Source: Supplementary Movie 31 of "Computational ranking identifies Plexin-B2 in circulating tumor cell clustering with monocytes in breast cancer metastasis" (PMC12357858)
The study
The authors study the transmembrane protein Plexin-B2 (PLXNB2) in breast cancer. They reduce or remove it in tumor cells and test how the cells behave in culture and in mice.

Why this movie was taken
It is the control (siCon, non-targeting siRNA) of a set of three from Fig. S5k; the other two received PLXNB2 siRNAs (a pool, siPB2, and a single one, siPB2-10). The cell line is not named in the movie list; it is probably a human breast cancer line, perhaps SKBR3 or HS578T, but this is unsure. By the general method, about 20,000 trypsinized cells are plated as a single-cell suspension in a 96-well plate coated with PolyHema and imaged in an IncuCyte live cell imager. Single grey panel, apparently brightfield or phase, with no fluorescent marker shown. Field 1.70 × 1.27 mm; scale bar 300 µm. Eight frames, about seven distinct; no clock is printed and the frame interval is not stated (assays were monitored for up to 24 h).

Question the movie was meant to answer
How are control tumor cells in suspension arranged over time, as a reference for cells with PLXNB2 knockdown?

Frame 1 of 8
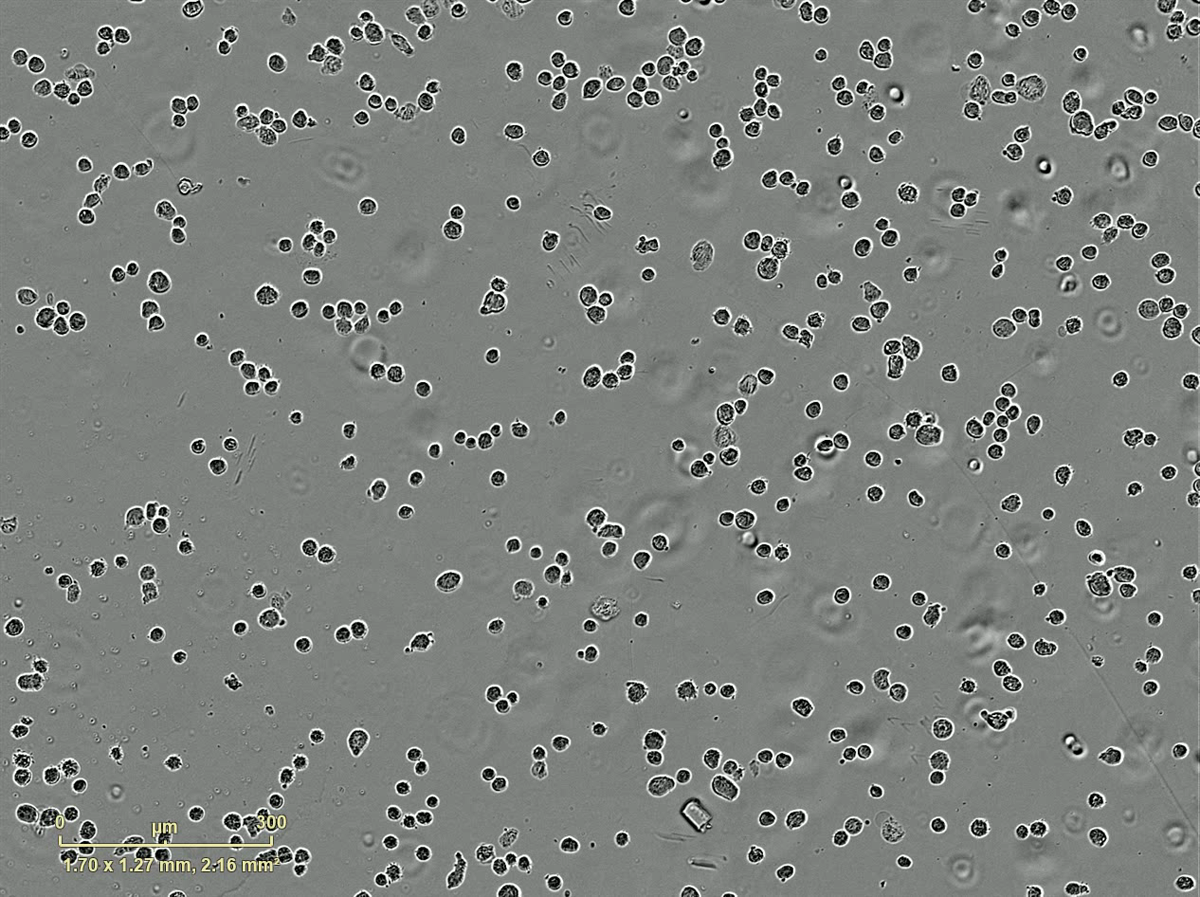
These are tumor cells, probably from a human breast cancer line, freshly stripped of their contacts by trypsin and kept off the substrate by PolyHema. With little to spread on, each cell's contractile actin cortex pulls it into a sphere, and the main partners left to grip are other cells. Suspended carcinoma cells generally meet by settling, drifting and probing with membrane protrusions, then hold on through cadherins and other surface proteins and may compact by actomyosin tension. Trypsin can clip such proteins, so strong adhesion may need time to recover. Plexin-B2, a semaphorin receptor, is known from other systems to signal to Rap and Rho GTPases and so affect adhesion and contractility. These control cells should keep normal levels, giving the reference for whether its loss changes assembly.

At this point the population is dispersed: most cells are round, roughly 20 µm across, and lie singly or in pairs and short chains of about three to seven. Neighbours keep their own outlines and touch only at narrow points, so these groups may be chance contacts, incomplete dissociation or early adhesion. Many cells bear small blebs or spiky projections, showing an active or stressed cortex. A few swollen, pale, granular bodies are probably dead cells that have lost membrane integrity.

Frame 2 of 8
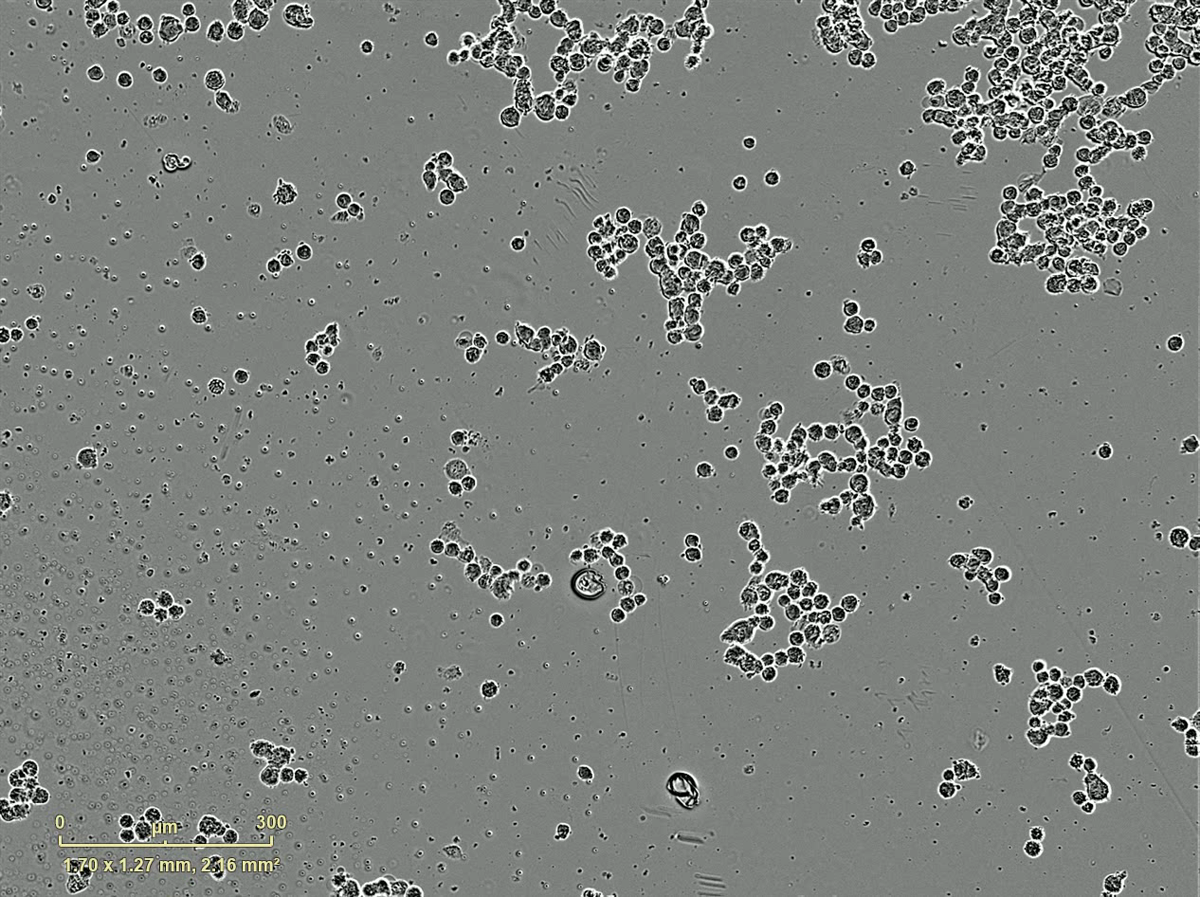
The control cells have gone from dispersed to aggregated within one interval: about 60% of the cell-covered area now belongs to branched strings, loops and loose sheets of more than twenty cells, the largest covering the area of over two hundred, with only scattered singles and small groups between. The total covered area has hardly changed, so this is gathering rather than a large influx. Gatherings this large, with wide gaps between them, favour real cell-cell adhesion over the chance contacts considered earlier, although individual cells cannot be followed across the jump.

The clusters' open shape suggests that cells stick where they first touch and rearrange little afterwards. Members mostly stay round and separately outlined, and some loops enclose empty space, so contractile tension has not yet compacted them into spheroids. Which proteins hold them is open: E-cadherin cannot be assumed, since one candidate line, SKBR3, lacks its gene (PMC3790762), and in other breast cancer cells ICAM1 binding between neighbours drives clustering (PMC8358026).

Cells have thinned out on one side and massed toward the opposite upper corner, so passive drift of fluid or settling probably raised encounter rates there. Fine particles, densest in the depleted area, may be cell fragments or settled material.

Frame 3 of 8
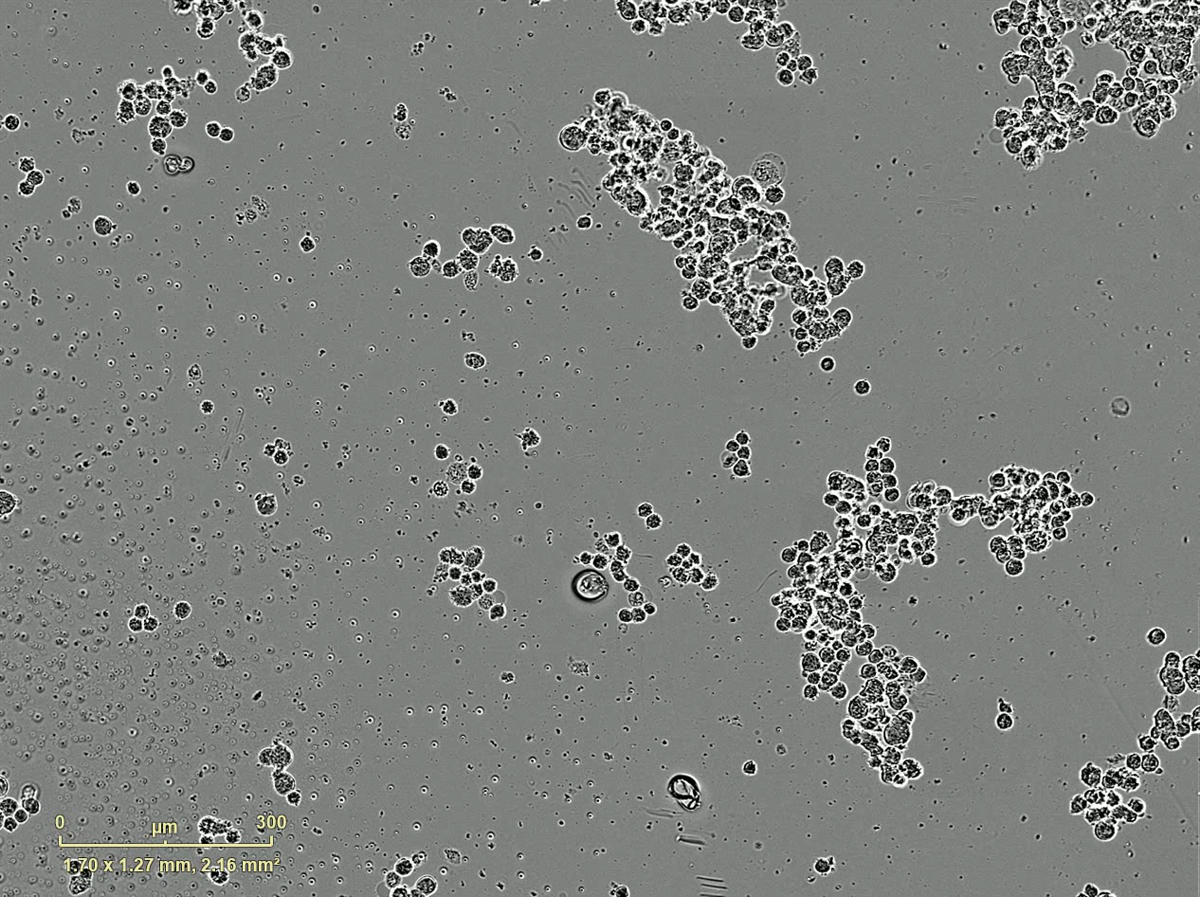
The control clusters are now gathered into larger aggregates, so growth has probably shifted from adding single cells to joining whole groups. The middle region, which held separate loops and strings, now holds two aggregates covering the area of roughly 180 and 200 single cells, with cleared space around them. The branched one, with a narrow bridge of cells between its lobes, looks like a recent merger. The two cover about twice the area of the three large clusters there before, so much of their material probably came from the upper-corner mass, now smaller in view, or from outside the field.

Marks on the plate stay put while clusters change position, so the cells remain unattached to the PolyHema and the aggregates can be carried into contact.

The two aggregates have fewer gaps, and inner cells overlap until their borders blur, through tighter contact, stacking or both. In the upper-corner mass some cells already share smooth outlines, so local compaction has begun, although a large gap remains. A small chain on the left has also folded into a clump, while the one beside it keeps its shape. The earlier suggestion that cells rearrange little after sticking therefore holds only for some groups. Actomyosin tension and spreading contacts probably help, but rims of round cells show that compaction is incomplete.

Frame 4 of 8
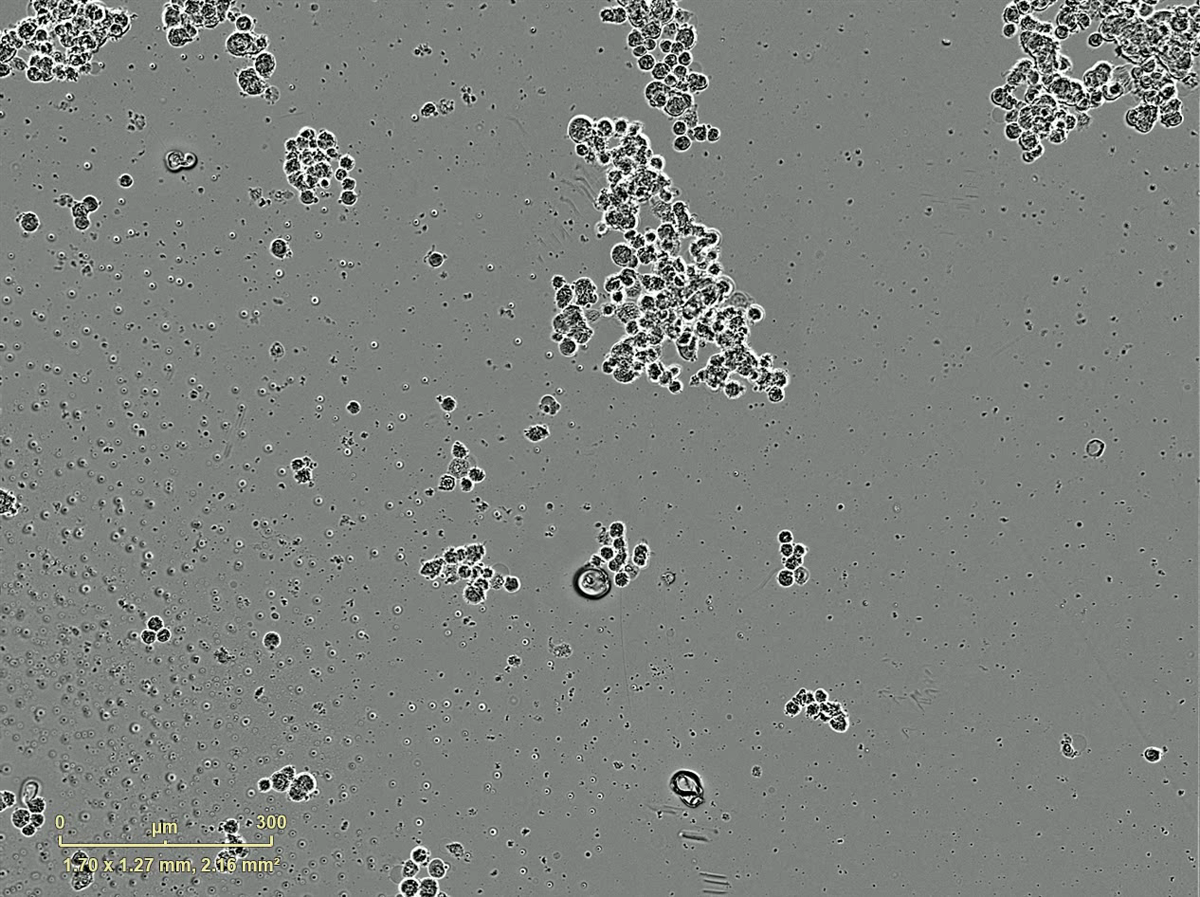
The control cells now behave mainly as cohesive groups that move and deform without scattering. The branched aggregate and the clusters near it have gone from the lower right, leaving almost no singles. Breakup would have left loose cells there, and the central aggregate has not grown enough to have absorbed them, so they probably drifted out of the field as units. A sheet of cells has likewise entered at the upper left, so the cell count in view partly reflects transport.

The central aggregate has probably swung to a steeper angle and widened toward its lower end, judging by a large cell at its tip and a pale, swollen one on its flank. Gaps have opened inside it, yet its cells stay connected, suggesting contacts strong enough to hold but loose enough to shift. The closing of gaps I noted earlier was therefore not steady compaction. A cluster from above now lies close to its upper end, but has not clearly fused.

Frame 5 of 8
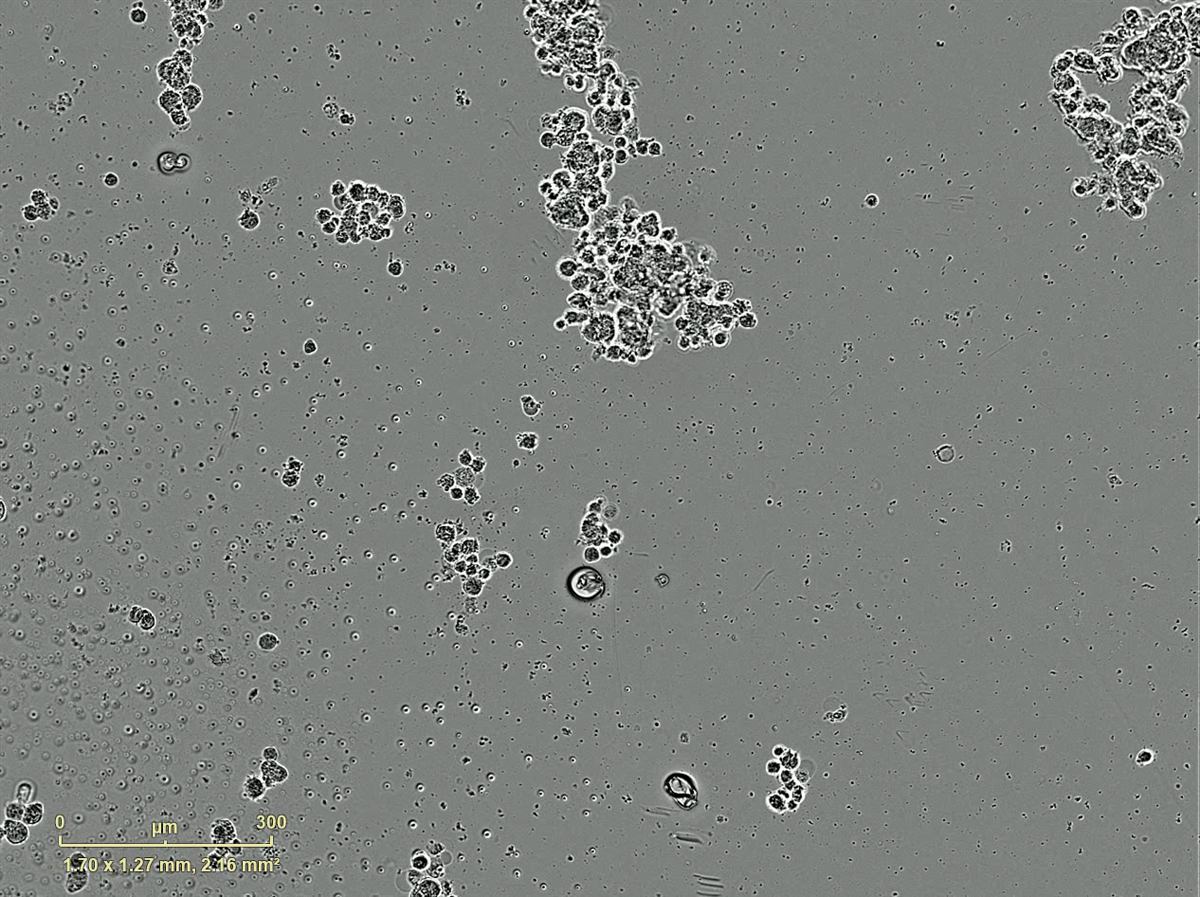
The control cells are now tightening the groups they have already formed. The central aggregate has become shorter and denser: most of the gaps that opened earlier in its body have closed. Within it, and along the arm above, more cells now share one smooth outline, making rounded lumps about 40–60 µm wide. Contacts between these cells have probably widened while cortical actomyosin tension lowered the group's free surface. Folding or stacking would also shrink the footprint, so adhesion need not have strengthened everywhere. Round cells at the margins show that compaction is local, in several nodules.

Small groups tighten too. The isolated cluster to the left has drawn its straggling row of cells into a rounder outline, and the short chain beside the round plate mark has folded into a knot with blurred borders, so a large aggregate is not required.

The cluster from above now lies against the arm and appears to touch it, so the two are probably joining. The small cluster on the left flank is no longer separate and may have been absorbed. At the upper right, the aggregate has turned, and smooth thick strands now ring the large gap it already had. The upper-left sheet has left view, so drift continues.

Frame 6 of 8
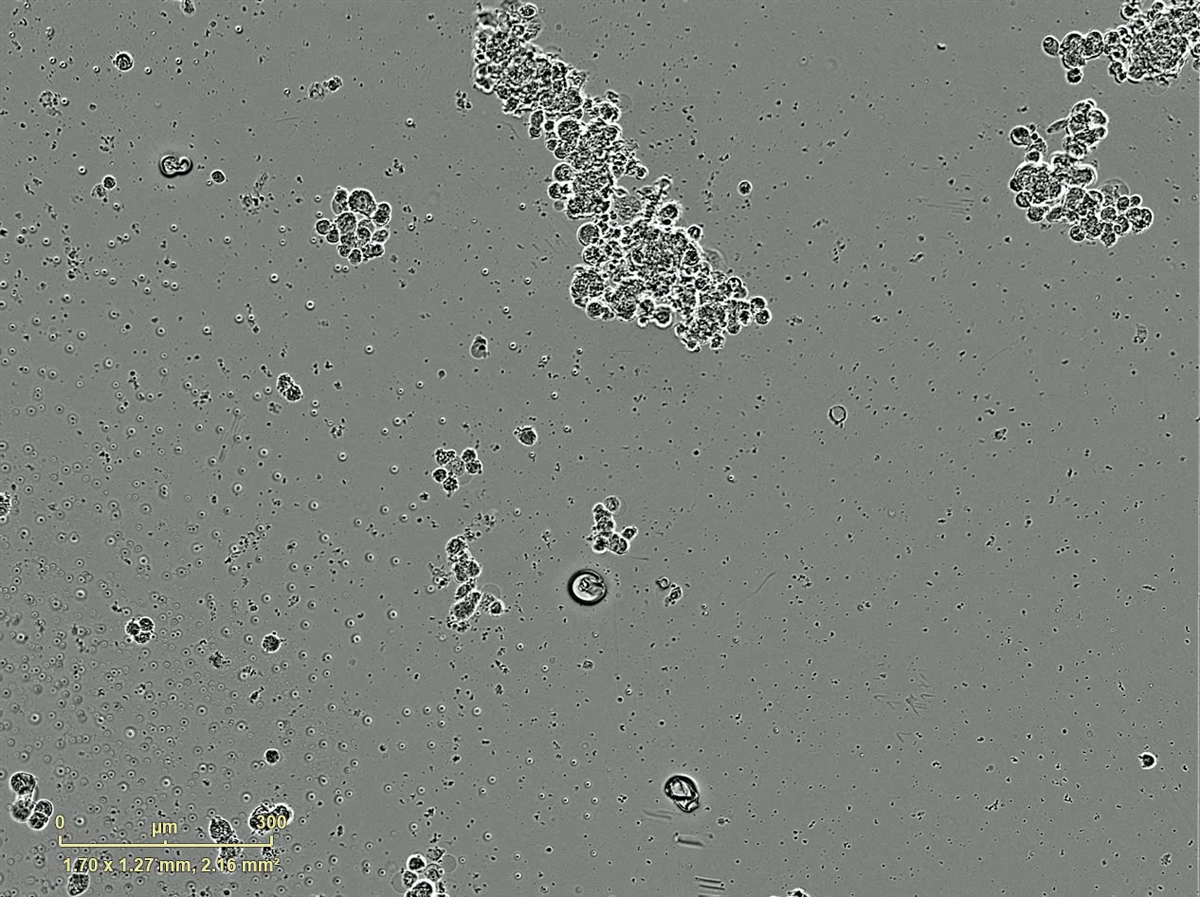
The control cells are now consolidating neighbouring groups into one continuous band. The upper cluster, the arm and the central aggregate run together, which supports the joining I suspected. The lobe on the aggregate's right flank, previously set off by a cleft, has also been drawn in. Spreading contacts and cortical tension probably close such clefts, while the beaded margin shows that the outer cells are still only partly incorporated.

The isolated cluster to the left has become rounder without shrinking, at about 8,500–9,000 µm², and one smooth lump about 45 µm wide stands out at its edge. Its cells are probably merging their contacts locally rather than drawing the whole group in further. A nearby group of about six cells stays loose around a pale, swollen and probably dead cell, so progress is uneven.

At the upper right, a dense mass and a separate knot replace the strands around a gap. Together they cover about as much area in view as the strands did, which favours a split at a weak bridge, though exchange by drift is not excluded. The knot carries a smooth lump about 70 µm wide among round cells, so compaction continues on both sides of the break. The upper-left string has drifted out of view.

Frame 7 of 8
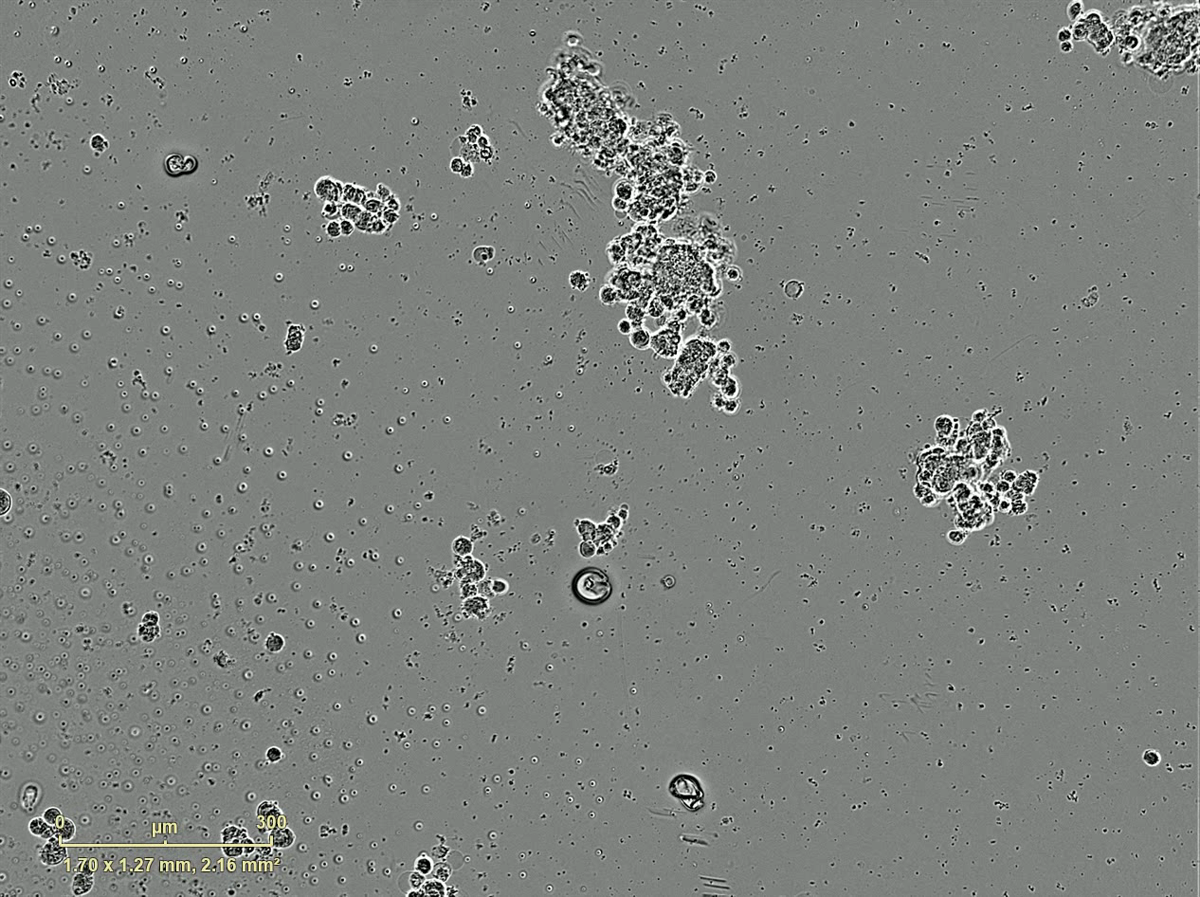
The control cells are now compacting around several local centres, so the broad band has become a chain of dense nodules joined by narrower necks. In the central aggregate, one nodule about 85–95 µm across has lost most internal cell borders, and a smooth, elongated one has formed toward the lower end. The uppermost nodule is larger, over 100 µm long, and partly out of focus, so it probably has depth. Cells have probably widened their contacts under cortical tension, although stacking would also blur borders. As each nodule draws inward, the links between them may be stretched, which fits the clefts and small gaps reopening nearby: the groups are connected but not blended.

The knot at the right has probably travelled about 440 µm as a unit while its loose chain folded in and its covered area fell by about 15%. It survives transport and compacts without joining the large mass. The group of about six cells around a pale, probably dead cell has apparently been carried a similar distance the opposite way, still loose, so fluid flow rather than crawling probably moves both. The left cluster is longer and narrower, but its area has not grown and its smooth lump persists, so it has probably turned or rearranged without loosening.

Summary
These tumor cells, kept off the substrate by PolyHema, build aggregates by meeting, holding on and then tightening their contacts. No clock is printed, so times are frame numbers within an assay of probably 24 h or less. In frame 1 most cells are round and single or in small, loosely touching groups. By frame 2 most belong to open strings, loops and sheets of up to about two hundred cells. In frame 3 large aggregates occupy the middle, probably by joining of local and incoming groups, and the upper-corner mass already shows smooth, compacted parts. In frame 4 the central aggregate loosens and shifts without scattering, and others leave view as units. In frames 5–6 gaps close, more cells share smooth outlines and neighbouring aggregates join into one band, while the upper-right mass probably splits. By frame 7 the band is a chain of dense nodules, from about 55 to over 100 µm across, linked by necks. Drift and settling probably bring cells together; surface adhesion probably holds them, and cortical actomyosin tension probably compacts them. No molecule is visible here.

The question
The control cells go from a dispersed suspension (frame 1) to large, cohesive clusters (frames 2–3), which stay together while shifting (frame 4), join (frames 5–6) and compact locally (frame 7). The movie answers clearly how control cells are arranged: they aggregate readily. The two knockdown movies of the set start with a similar cell-covered area, and their cells also cluster, but less: the area-weighted mean cluster in frames 2–3 is about 85–110 single-cell areas in the control against about 20–30 in both knockdowns. That fits a role for Plexin-B2 in clustering but does not prove it, because each condition is one field, clusters drift in and out (the control's covered area nearly halves from frame 2 to 7), the interval is unknown and stacking hides cell numbers. Replicate whole-well counts, matched for density and viability, are needed.

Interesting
First, compaction starts at several centres within one aggregate, at the upper right from frame 3 and elsewhere by frames 4–7. Some groups of only about ten cells also tighten (frames 3–7), while one of about six around a pale, probably dead cell stays loose. Contact maturity and viability may therefore matter more than cell number. I am moderately confident, since stacking also blurs borders. Confocal imaging with membrane, myosin and viability labels, plus blebbistatin, would test this.

Second, fine particles become abundant after frame 1 and keep accumulating until about frame 5, then level off. They could be fragments from dying cells, shed blebs or vesicles, or settled medium particles. The increase is clear; its origin is uncertain, and similar particles appear in the knockdowns. Annexin V, a caspase reporter, a membrane dye and cell-free wells would separate these, and show whether detachment-induced death (anoikis) contributes.

Third, cells differ widely in size, and large ones about 40 µm across sit at cluster edges (frames 3–4). They could be polyploid, fused or swollen cells, perhaps differing in adhesion or tension. The size difference is clear, but edge preference is a guess from few cells. DNA staining and tracking in mixed-label clusters would test it.

